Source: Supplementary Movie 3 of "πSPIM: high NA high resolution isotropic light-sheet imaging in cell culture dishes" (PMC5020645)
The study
The authors build a light-sheet microscope in which an oil-immersion objective below a glass-bottom dish sends in an oblique light sheet and a tilted water-dipping objective above collects the fluorescence, so that living cells can be filmed on the cover slip surface. They test it on fluorescent beads, yeast and cultured mammalian cells.

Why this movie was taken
It is an additional example of live imaging in mammalian cells. HEK293T cells were transiently transfected with two markers: EB3-GFP (green), a protein that binds microtubule plus ends and is used here to visualize microtubules, and CD3δ-mCherry (red), used as a marker of the endoplasmic reticulum (ER). No drug or other treatment is mentioned. The movie is a single panel with both colours merged. Each frame is a maximum intensity projection of 35 planes 500 nm apart, so depth is flattened. There are 100 stacks, one every 700 ms, and the printed clock runs from 0.00 to 69.30 sec. Scale bar 5 µm.

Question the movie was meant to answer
How do the EB3-labelled microtubules behave over time in a living cell, and where are they relative to the ER marker?

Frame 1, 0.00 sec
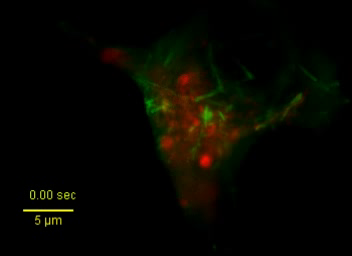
This HEK293T cell carries two interacting networks: microtubules, which grow and shrink mainly at their plus ends, and the ER, which in other cells is spread along microtubules by motors and by attachment to growing tips. EB3 recognises the freshly added, GTP-like tubulin at a growing end, so at low levels it forms short comets that vanish when growth stops; in excess it also coats the lattice. The movie asks how these microtubules behave over about 70 seconds and where they lie relative to the ER.

At the start the cell is attached and drawn out into arms. EB3-GFP marks straight or bent rods, some about 2–3 µm long, longer than typical comets, so overexpression has probably extended labelling onto the lattice. A compact EB3 focus amid the ER-rich cell body could be the centrosome, though microtubules crossing in projection would look similar. CD3δ-mCherry fills the cell body diffusely and concentrates in round bodies about 1 µm across, rather than resolving into a fine network. Unassembled CD3δ is a known ER-associated degradation substrate, so these may be swollen ER or accumulated protein. Several EB3 rods extend into ER-poor margins, while both markers run along one arm; overlap in projection does not prove contact. Growth direction cannot yet be read.

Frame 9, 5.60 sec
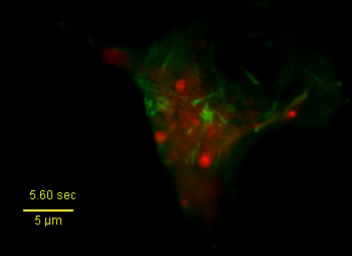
Microtubules are growing at several sites, so some growth directions can now be read. In the ER-poor margin, the leading end of an EB3 rod advances about 0.9 µm while its rear follows: roughly 0.16 µm/s, within the usual range for plus-end growth. This fits tubulin addition in front and EB3 loss behind, making this rod a long comet rather than a fixed coated lattice. It runs along the rim of a dark round area, not outward on a line from the EB3 focus. EB3 also extends outward along the arm. A short rod lengthens alongside the stationary focus rather than from it, so it does not yet show whether the focus is a centrosome.

The CD3δ bodies move independently: one shifts toward the cell edge, another slips inward, and the brightest stays put, ruling out whole-cell drift. A further body appears beyond the arm by 2.1 s and approaches it at about 0.6 µm/s, faster than these tips. Motor transport is possible, but its origin and attachment are unclear. These bodies may therefore include separate vesicles, perhaps lysosomes retaining mCherry, besides the ER possibilities suggested earlier.

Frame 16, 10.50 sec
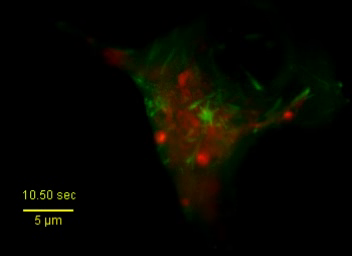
Microtubule growth continues outward while older EB3 labelling clears, the turnover expected if tips add fresh tubulin and EB3 leaves as the lattice ages. In the ER-poor margin the same comet advances about 0.6 µm, now nearer 0.12 µm/s, and shortens as its rear catches up. Along the arm, labelling fades near the cell body but remains toward the tip, where one end moves outward. The EB3 focus stays in place and now bears several short rays. This aster shape strengthens the case for a centrosome nucleating microtubules, though the rays' polarity is not yet resolved.

The CD3δ body that reached the arm stops its fast approach, shifts outward by about 0.5 µm near 8.4 s, then returns inward. Other bodies do not share the excursion, so it could reflect opposing motors or loose tethering. The upper body changes from round to elongated and bent, with fainter material beside it. That favours a deformable membrane compartment over a rigid aggregate, although overlapping bodies in projection could look alike.

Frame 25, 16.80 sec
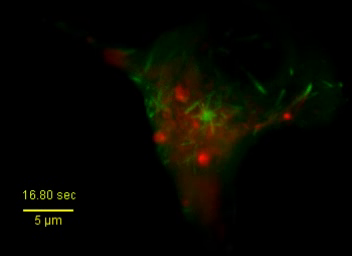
Microtubules are growing out of the EB3 focus, as expected if it is a centrosome, and on these rays the plus ends point outward. The focus stays put while its rays become clearer. One ray extends into the ER-rich region from about 1 to 1.7 µm by 14 s, near 0.2 µm/s, then barely lengthens, so this end may have paused or turned out of the projection plane. A neighbouring rod moves away from the focus at only about 0.1 µm/s. This polarity need not hold everywhere: the margin comet heads almost at right angles to a line from the focus, so its microtubule must curve or start elsewhere. That comet also slows slightly, and fresh EB3 labelling appears near the far margin beyond the arm, so growth continues there too.

The upper CD3δ body travels about 1.5 µm inward, rounding up and then broadening beside fainter material, while the brightest body stays still and the arm body barely moves. It ends nearer the centrosome, so dynein-driven transport is possible, but no track is visible. Its shape changes further support a deformable membrane compartment.

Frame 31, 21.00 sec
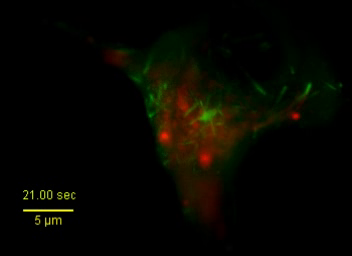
The centrosome keeps sending out microtubules while growth at the periphery slows unevenly. A new EB3 ray emerges from the focus on the side facing the ER-rich cell body, lengthening from about 1.1 µm at 18.9 s to 1.8 µm at 21 s, near 0.3 µm/s. The focus also becomes elongated, probably because young microtubules overlap its core. The older ray across the ER barely lengthens, so its stall persists. In the ER-poor margin the earlier comet's front nearly stops as its label thins, whereas its neighbour and a rod near the far margin each advance about 0.5 µm, at roughly 0.1 µm/s. Tips in the same cytoplasm are therefore controlled individually.

The CD3δ body at the arm rests until 18.9 s, then moves outward about 0.9 µm at 0.4 µm/s. This start-and-stop, reversing motion favours motors or a tether over simple diffusion. The edge body shifts about 0.5 µm inward, while the upper body stretches and dims, again suggesting deformable membrane, though tilting in depth could contribute.

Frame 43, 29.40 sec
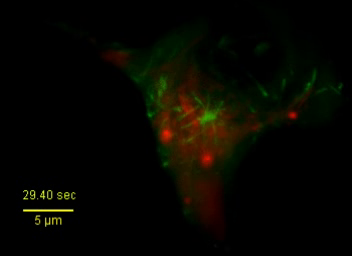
The centrosome keeps sending microtubules into the ER-rich body, while outer tips grow at different speeds and not all away from the centre. Its aster fans out: one ray lengthens, and two EB3 rods beside it move roughly 0.6–0.9 µm outward between CD3δ bodies, near 0.1 µm/s. From about 27 s another rod appears between the cell edge and the aster, and its front advances toward the centrosome, so at least one plus end points inward. Near the end of the arm, the EB3 rod extends about 1.5 µm, mostly after 25 s, faster than its rear clears, so it becomes longer. The older margin comet advances only about 0.4 µm.

The CD3δ strand that has run along the arm from the start does not follow this growth: its outer end crept about 0.8 µm outward during the first 19 s but now hardly moves, while the EB3 tip goes on ahead. That argues against attachment to this tip. In cultured cells ER tubules mostly slide along existing microtubules (PMC7090928). Another thin strand becomes visible at the upper margin by 28 s; it may be an ER tubule extending or entering view. The arm's round body drifts slightly back inward, independently of the strand.

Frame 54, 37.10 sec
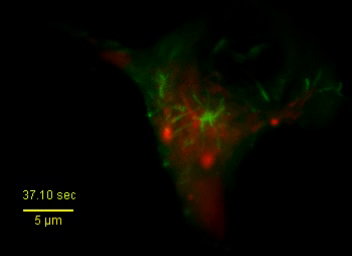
Organelle movement now clearly outpaces microtubule growth. The arm's CD3δ body runs inward about 1.4 µm by 32.2 s, peaking near 1 µm/s, then creeps another 0.6 µm. Dynein would explain this burst if the arm's microtubules have plus ends outward, but mixed polarity is possible. The outer ER strands stay extended, which favours a separate vesicle over a swelling of those strands, although the strand linking the arm to the cell body dims almost to background by 33.6 s as the body passes inward.

Above the centrosome, a CD3δ strand extends about 1 µm by 33.6 s, then curls into a loop at the edge of a dark round area, possibly the nucleus. No EB3 tip leads it, so it could be an ER tubule sliding along an existing microtubule; fusion cannot be confirmed. The thin upper strand fades, either retracting or leaving view.

The aster keeps growing: two EB3 rods advance roughly 0.7–1.2 µm toward the edge body, while the margin comet manages only about 0.07 µm/s. The rod growing inward from the edge side advances another 0.5 µm toward the centrosome. The arm's EB3 rod thins and splits into two segments, probably separate microtubules, and the nearer one begins to swing out of line with the arm.

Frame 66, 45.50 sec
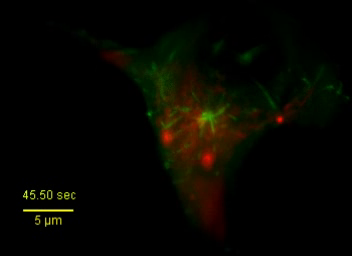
Microtubules keep growing outward to some of the cell's edges, but others now grow back inward. The margin comet between the dark round area and the arm speeds up: its front advances about 1.1 µm (0.13 µm/s) while its rear hardly moves, so it lengthens from about 2 to over 3 µm. Here EB3 is lost behind more slowly than it is added in front, probably helped by overexpression. Rods from the aster reach the periphery beside the edge body at about 0.1 µm/s, and the centrosome extends another ray from about 1.1 to 1.6 µm. By contrast, the rod on the edge side keeps advancing toward the centrosome at about 0.06 µm/s. Near the end of the arm, the nearer EB3 segment bends into a hook by 39 s, and its bright end then leaves the arm's line toward the dark area. Above the edge body, a bright EB3 cluster breaks up into diffuse signal, consistent with growth stopping there.

The arm's CD3δ body creeps outward, then jumps about 0.35 µm after 44 s, reversing its earlier inward run. The lengthening tip is still short of it, so tip-pushing is unlikely; a motor could do this, but mixed polarity leaves its identity open. A smaller CD3δ body rests about 1.4 µm farther out. The CD3δ loop fades, so it was not a stable tubule junction.

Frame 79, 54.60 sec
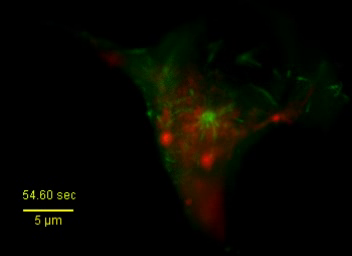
The arm now behaves like a place where motion is blocked or reversed. The tip of the long EB3 rod beside it stops at about 47 s, then slips back about 0.5 µm while its shaft bows into an arc, as if compressed against the edge or pushed sideways by flow or motors; slight shortening is also possible. EB3 stays along it, supporting lattice labelling by excess protein.

The CD3δ body beside that tip keeps moving, first slightly outward, then about 1 µm inward between 48 and 53 s (roughly 0.2 µm/s), then back out by about 0.4 µm. From about 50 s the smaller CD3δ body farther out probably follows it inward, and the two lie so close that they look like one elongated body. The strand linking the arm to the cell-body ER brightens again. This weakens my earlier preference for a separate vesicle: both could be swellings on one ER tubule, though overlap in projection remains possible.

The centrosome keeps its array of rays, one of which hardly lengthens and fades, while a short comet on the arm-facing side advances at only about 0.09 µm/s. The hooked rod near the end of the arm continues toward the dark round area, and new short EB3 rods appear beyond the arm, so growth there continues.

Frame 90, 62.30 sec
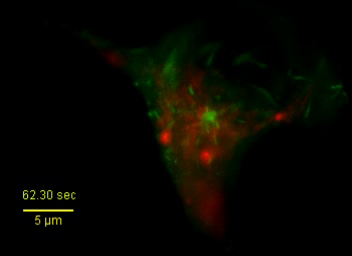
Microtubules leaving the centrosome now separate into true comets, while older ends lose EB3. One ray facing the tapered end of the cell body advances only about 0.3–0.4 µm, but its rear clears, leaving a short rod detached from the focus. The bowed rod beside the arm dims without its tip moving, so growth there has probably paused; no shortening is visible. Beyond the arm, another rod lengthens, and the rod that hooked earlier keeps growing toward the dark round area rather than outward.

An EB3 rod from the aster also crosses the CD3δ body nearest that tapered end and moves outward, while the body shifts about 0.4 µm toward the centrosome, mostly after 59 s. The opposite directions argue against pushing or towing by that tip; dynein is possible, though projection hides whether they touch.

The arm's CD3δ body moves outward about 0.8 µm by 57 s and becomes a single round, brighter body, as if the smaller one had merged with it or lay over it. It rests, then slips back about 0.4 µm after 60.9 s, elongating during the return, as expected of membrane pulled by motors or a tether.

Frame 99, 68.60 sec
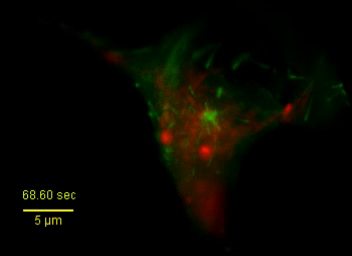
Organelle transport in the arm reverses again, as fast as the inward burst near 31 s, while microtubule tips keep creeping. The arm's CD3δ body first slips about 0.6 µm inward until 65.8 s, then runs outward about 1.7 µm, peaking near 1 µm/s around 67 s. It elongates along its path, and CD3δ signal spans the stretch behind it back to the cell body, as expected if an attached ER tubule were being drawn out. Kinesin is possible if plus ends point outward along its track, but some microtubules near the arm have grown the other way, and recoil of a tether is also possible. The neighbouring bowed EB3 rod has nearly faded, so its growing tip is unlikely to be pulling.

Between the centrosome and the dark round area, an EB3 spot brightens, lengthens to about 1 µm and moves away from the centrosome at only about 0.1 µm/s. It may be a microtubule climbing over the rim of the nucleus, where projection would hide part of its speed. The hooked rod beyond the arm also brightens as its tip advances toward the dark area. The CD3δ body nearest the tapered end shifts another 0.4 µm toward the centrosome, continuing its slow inward motion, which still fits dynein.

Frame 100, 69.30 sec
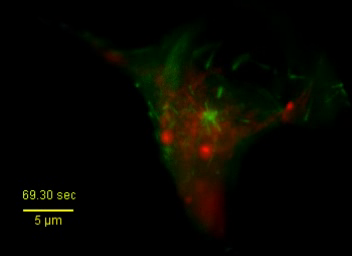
The CD3δ body in the arm continues its outward run but is slower than at its peak: its bright core moves about 0.3 µm in this last 0.7 s, roughly 0.4 µm/s against nearly 1 µm/s around 67 s. The core becomes rounder and leaves dimmer CD3δ behind it, still continuous with the strand to the cell body. That fits a membrane swelling pulled along an ER tubule by a motor, relaxing as the pull eases, or two bodies drawing apart again. Some of the earlier elongation may be movement during the stack, and a vesicle passing over ER would look similar.

Microtubules show no clear change, as expected: tips growing at 0.1 µm/s would cover only 0.07 µm. The centrosome keeps its rays, and the rod at the rim of the dark round area stays bright.

Over the whole movie, most rays grow outward from the centrosome through the ER-rich body, each tip at its own pace, but other microtubules run obliquely or back inward: one toward the centrosome from the edge side, another hooking away from the arm. CD3δ bodies make faster runs in both directions. No ER pulling by a growing tip was demonstrated.

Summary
Most microtubules seen at the centrosome of this HEK293T cell grow outward, others grow obliquely or inward, and membrane bodies move independently among them. EB3 binds fresh tubulin at growing plus ends, so advancing rods report polymerisation, although overexpression probably leaves some lattice labelled. At 0 s, a compact EB3 focus lies in the ER-rich cell body. By 10.5–16.8 s it carries an outward-growing aster, and it stays nearly fixed to the end. Tips advance at about 0.06–0.3 µm/s, and some stall while neighbours continue. Rods reach the cell edges by 45.5 s; one beside the arm stops near 47 s, slips back about 0.5 µm and bows by 54.6 s, then nearly fades by 68.6 s.

CD3δ fills the cell body, forms round bodies and, from the first frame, strands along the arm. The arm's main body runs inward between 29.4 and 37.1 s, and outward after 65.8 s, each time peaking near 1 µm/s. Motors are the likely cause, but none was labelled.

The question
The movie answers the question partly. Microtubule behaviour is fairly clear: the aster at 16.8, 37.1, 54.6 and 69.3 s shows centrosomal organisation, and the sequences between show growth, pausing and EB3 loss. Growth is not uniformly outward: one rod advances toward the centrosome between about 27 and 48 s, and another hooks away from the arm after about 37 s. Shrinkage cannot be followed, because EB3 leaves ends that stop growing.

Position is clear only in projection. Microtubules radiate through the ER-rich cell body and share the arm with CD3δ strands, but also grow in ER-poor areas throughout. Flattened depth prevents proof of contact. In the arm the CD3δ strand's outer end crept outward until about 19 s, then stayed behind while the EB3 tip advanced to 29.4 s; tip-driven ER pulling was not demonstrated.

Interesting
First, the arm's CD3δ body reverses repeatedly, in bursts several times faster than nearby tips. A smaller body probably follows it inward at about 50–53 s, and by 57 s only one round body is seen. They could be swellings on one ER tubule, or separate vesicles that overlap or fuse. Directed motion is likely, identity uncertain. Co-label with a second ER marker and a lysosome dye, then acutely inhibit dynein or kinesin.

Second, the EB3 rod beside the arm bows once its tip stops (45.5–54.6 s), then fades. Compression at an obstacle is plausible, with low to moderate confidence; sideways flow could also bend it. Tubulin, actin and membrane labels, with low EB3 expression, would show whether the polymer buckles, and whether fading means depolymerisation or only EB3 loss.

Third, some plus ends point inward. These microtubules could have turned at the cell edge, as the hooked one suggests, or started away from the centrosome. Confidence in the direction is moderate to high, in the origin low. It also means that the direction of a CD3δ run does not by itself identify the motor. A tubulin label with unflattened stacks, and a Golgi or other nucleation-site marker, would trace where they begin.

